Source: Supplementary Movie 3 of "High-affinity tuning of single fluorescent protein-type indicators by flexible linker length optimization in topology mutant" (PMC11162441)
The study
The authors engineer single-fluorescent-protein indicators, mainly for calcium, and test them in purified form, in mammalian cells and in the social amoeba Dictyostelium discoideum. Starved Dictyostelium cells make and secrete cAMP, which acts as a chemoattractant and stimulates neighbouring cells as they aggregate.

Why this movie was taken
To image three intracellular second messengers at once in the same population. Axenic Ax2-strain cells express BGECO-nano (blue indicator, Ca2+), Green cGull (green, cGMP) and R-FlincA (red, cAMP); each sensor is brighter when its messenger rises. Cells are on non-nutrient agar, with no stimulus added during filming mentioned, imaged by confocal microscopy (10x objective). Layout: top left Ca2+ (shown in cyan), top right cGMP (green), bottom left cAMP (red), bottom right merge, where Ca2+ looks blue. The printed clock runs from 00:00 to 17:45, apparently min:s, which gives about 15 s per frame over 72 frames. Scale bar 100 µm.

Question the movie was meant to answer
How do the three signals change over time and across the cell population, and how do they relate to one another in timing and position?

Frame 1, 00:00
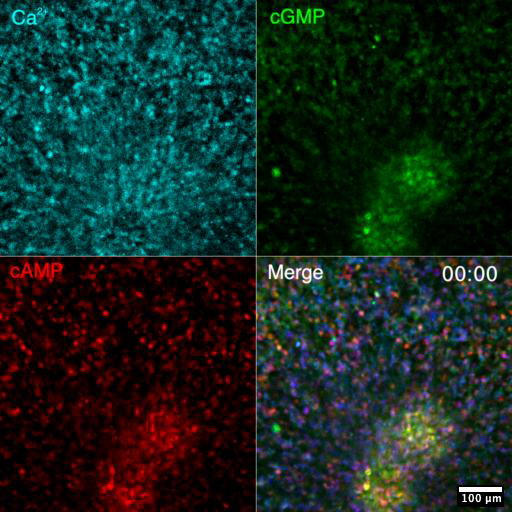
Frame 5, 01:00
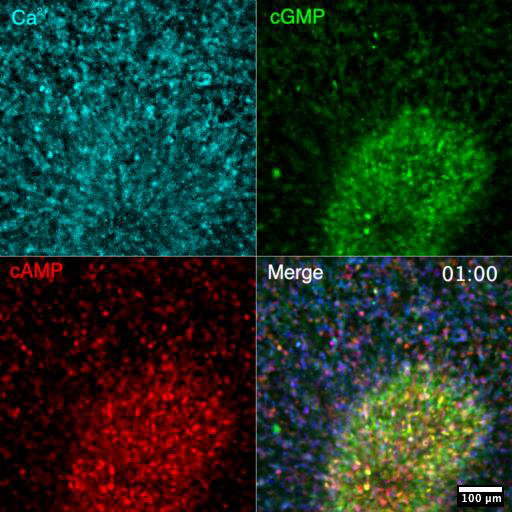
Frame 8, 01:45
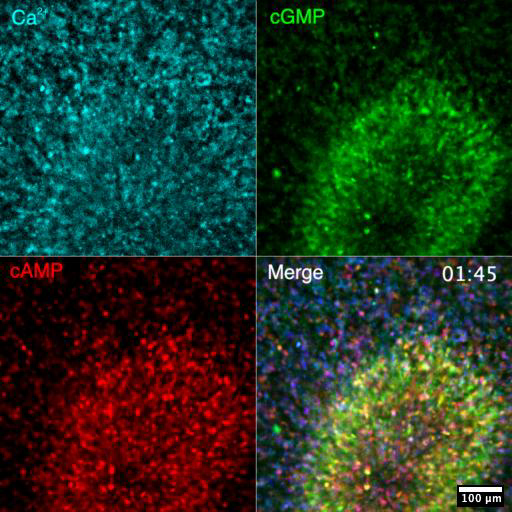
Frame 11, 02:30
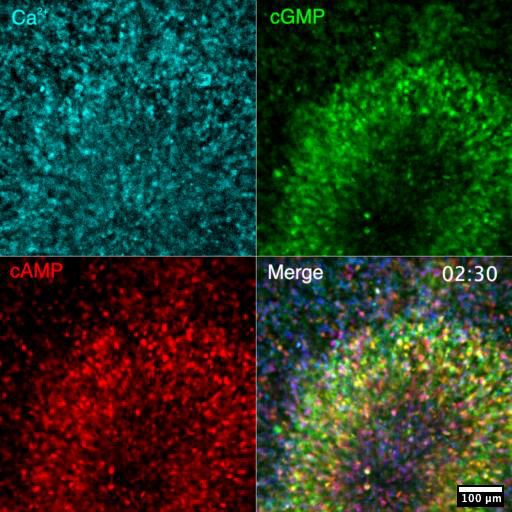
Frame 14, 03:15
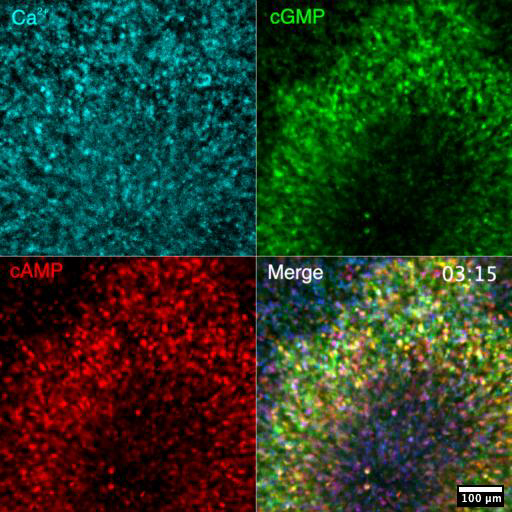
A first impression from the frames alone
The Ca2+ rise leads and ends long before cGMP peaks. Seen: after comparison with local rest, Ca2+ forms a thin outer ring (frames 5-8, 29-36, 52-59). It peaks about 30-45 s before cGMP and lasts about 50 s, against about 2 min for cGMP. Established: with a sudden cAMP dose the cGMP response is very fast, so Ca2+ would not be expected to peak well ahead of it. Inference: under a gradually rising natural wave, Ca2+ entry may have a lower threshold or faster adaptation than guanylyl cyclase, so the order of messengers would depend on stimulus shape. Slow Green cGull reporting is the main alternative.

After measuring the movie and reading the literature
Calcium leads the cyclic-nucleotide signals in Dictyostelium waves
In three waves crossing one field of aggregating slime-mould cells, the calcium reporter peaked about 35 seconds before the cGMP reporter and lasted less than half as long; the source paper already plots and states that calcium comes first, and a slow cGMP reporter could account for most of the lag.

Starved Dictyostelium cells pass waves of cAMP outward from an aggregation centre. This movie shows three waves in one field, with calcium, cGMP and cAMP reporters in the same cells.

First, what fails or is missing. Calcium does not end long before cGMP peaks: it falls to half a median of 12 s before, and 30 s or more before in only 8 of 378 patch-waves. The cause cannot be tested here: the cGMP sensor's speed in these cells is unknown to me, and nothing compares sudden with gradual stimuli.

What is seen is the order of peaks. Calcium peaked first in 393 of 393 patch-waves, by a median of 35 s, including on uninterpolated frames. Random pairing gave 208 of 393 positive, with only 53 in the 20-50 s range against 383 for real pairs. Calcium was narrower in 378 of 378, 45 against 118 s. The lead at half-rise was 16 s, and at least one frame in 227 of 378. Patches share waves, so the true replication is three waves.

Is it optical or due to cell shape? The main calcium panel is not ratioed, and calcium dips slightly while green and red are high. Correcting for that moves its peak by about 5 s. Fig. 2a shows spontaneous calcium pulses with this sensor in ratio to a reference. Against a fixed pulse length, the same sensor gave 85 s in Movie 1, and one low-affinity sensor, CaMP2_F391W, gave 45 peaks.

What the lag means is unclear. The calcium peak sits near the steepest cGMP rise, as a slow or accumulating readout would give. An assumed 30-s sensor delay brings the half-rises within 5 s and leaves 5-10 s of peak lead in each wave, less than a frame. The corrected cGMP pulse is still 90-95 s wide against 50-55 s. A saturating cGMP sensor could also widen it. I therefore infer an early, short calcium pulse with an inflated peak lag, but claim no mechanism. The calcium sensor decays with about 27 s in cells after a dose, which would delay calcium rather than advance it.

The finding is the source paper's own. Its text says calcium rises and peaks earliest and that cGMP had been thought to come first; Fig. 4b plots it and Fig. 4c shows it in space. In a separate study, cells lacking guanylyl cyclases keep their calcium response, so calcium does not need cGMP. New here are only whole-field counts, widths and the sensor-delay check.

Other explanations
1. Order set by biology alone: Ca2+ entry has a lower threshold or faster adaptation than guanylyl cyclase under a gradual wave. About 15%. For: width difference survives simple correction in 3 of 3 waves. Against: most of the peak lag does not survive it; no stimulus comparison, mutant or single-cell data. 
2. Onset and peak lag entirely slow Green cGull. About 20%. For: a 30-50-s delay removes the half-rise lag to within 5 s and leaves 0-10 s of peak lag. Against: width difference remains; the real sensor rates were not found. 
3. Optical interference or cell-shape change. About 5%. For: raw unratioed Ca2+ panel; Ca2+ dips about 5% while green and red are high; CaMP2_F391W, a low-affinity sensor, gave 45 patch peaks. Against: cancelling the dip shifts the Ca2+ peak by at most about 5 s (width to 55-60 s; doubling that correction gives up to 70 s); ratio imaging in Fig. 2a shows the pulses.

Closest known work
Nearest: PMC11162441 (opened), same movie, same order. Left as new: only whole-field counts and widths, and the sensor-delay check. 
PMC13696953 (passages read): bath cAMP gives a Ca2+ peak at about 12-20 s; cells lacking both guanylyl cyclases still respond without a significant delay; no natural waves or cGMP imaging in passages read. 
PMC12824319 (passages read): giant cells, first Ca2+ phase linked in time to initial cAMP synthesis, second phase later; no cGMP in passages read. 
PMC5789972 (passages read): R-FlincA cAMP waves in Dictyostelium; its triple imaging is in MIN6 cells. 
PMC9445041 (passages read): Red cGull; no binding rates found. 
PMC9300675 (abstract only): Ca2+ waves depend on cAMP relay.

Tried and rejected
Random patch and time-shift null, with original and symmetric windows (does not reproduce the lag). Uninterpolated frames (lag persists). Add-back of green or red signal (lead persists). First-order correction per wave (removes half-rise lag and most of peak lag, not the width difference). Low-passing Ca2+ to predict cGMP fits with R2 0.95-0.96 but needs 75-90 s, longer than the late decay allows. Saturation of the cGMP sensor cannot be pinned down from display-scaled data: assumed saturation narrows cGMP to 35-80 s, so it could explain the width difference, but leaves the peak at 0 s. Searches for Green cGull rates found none.

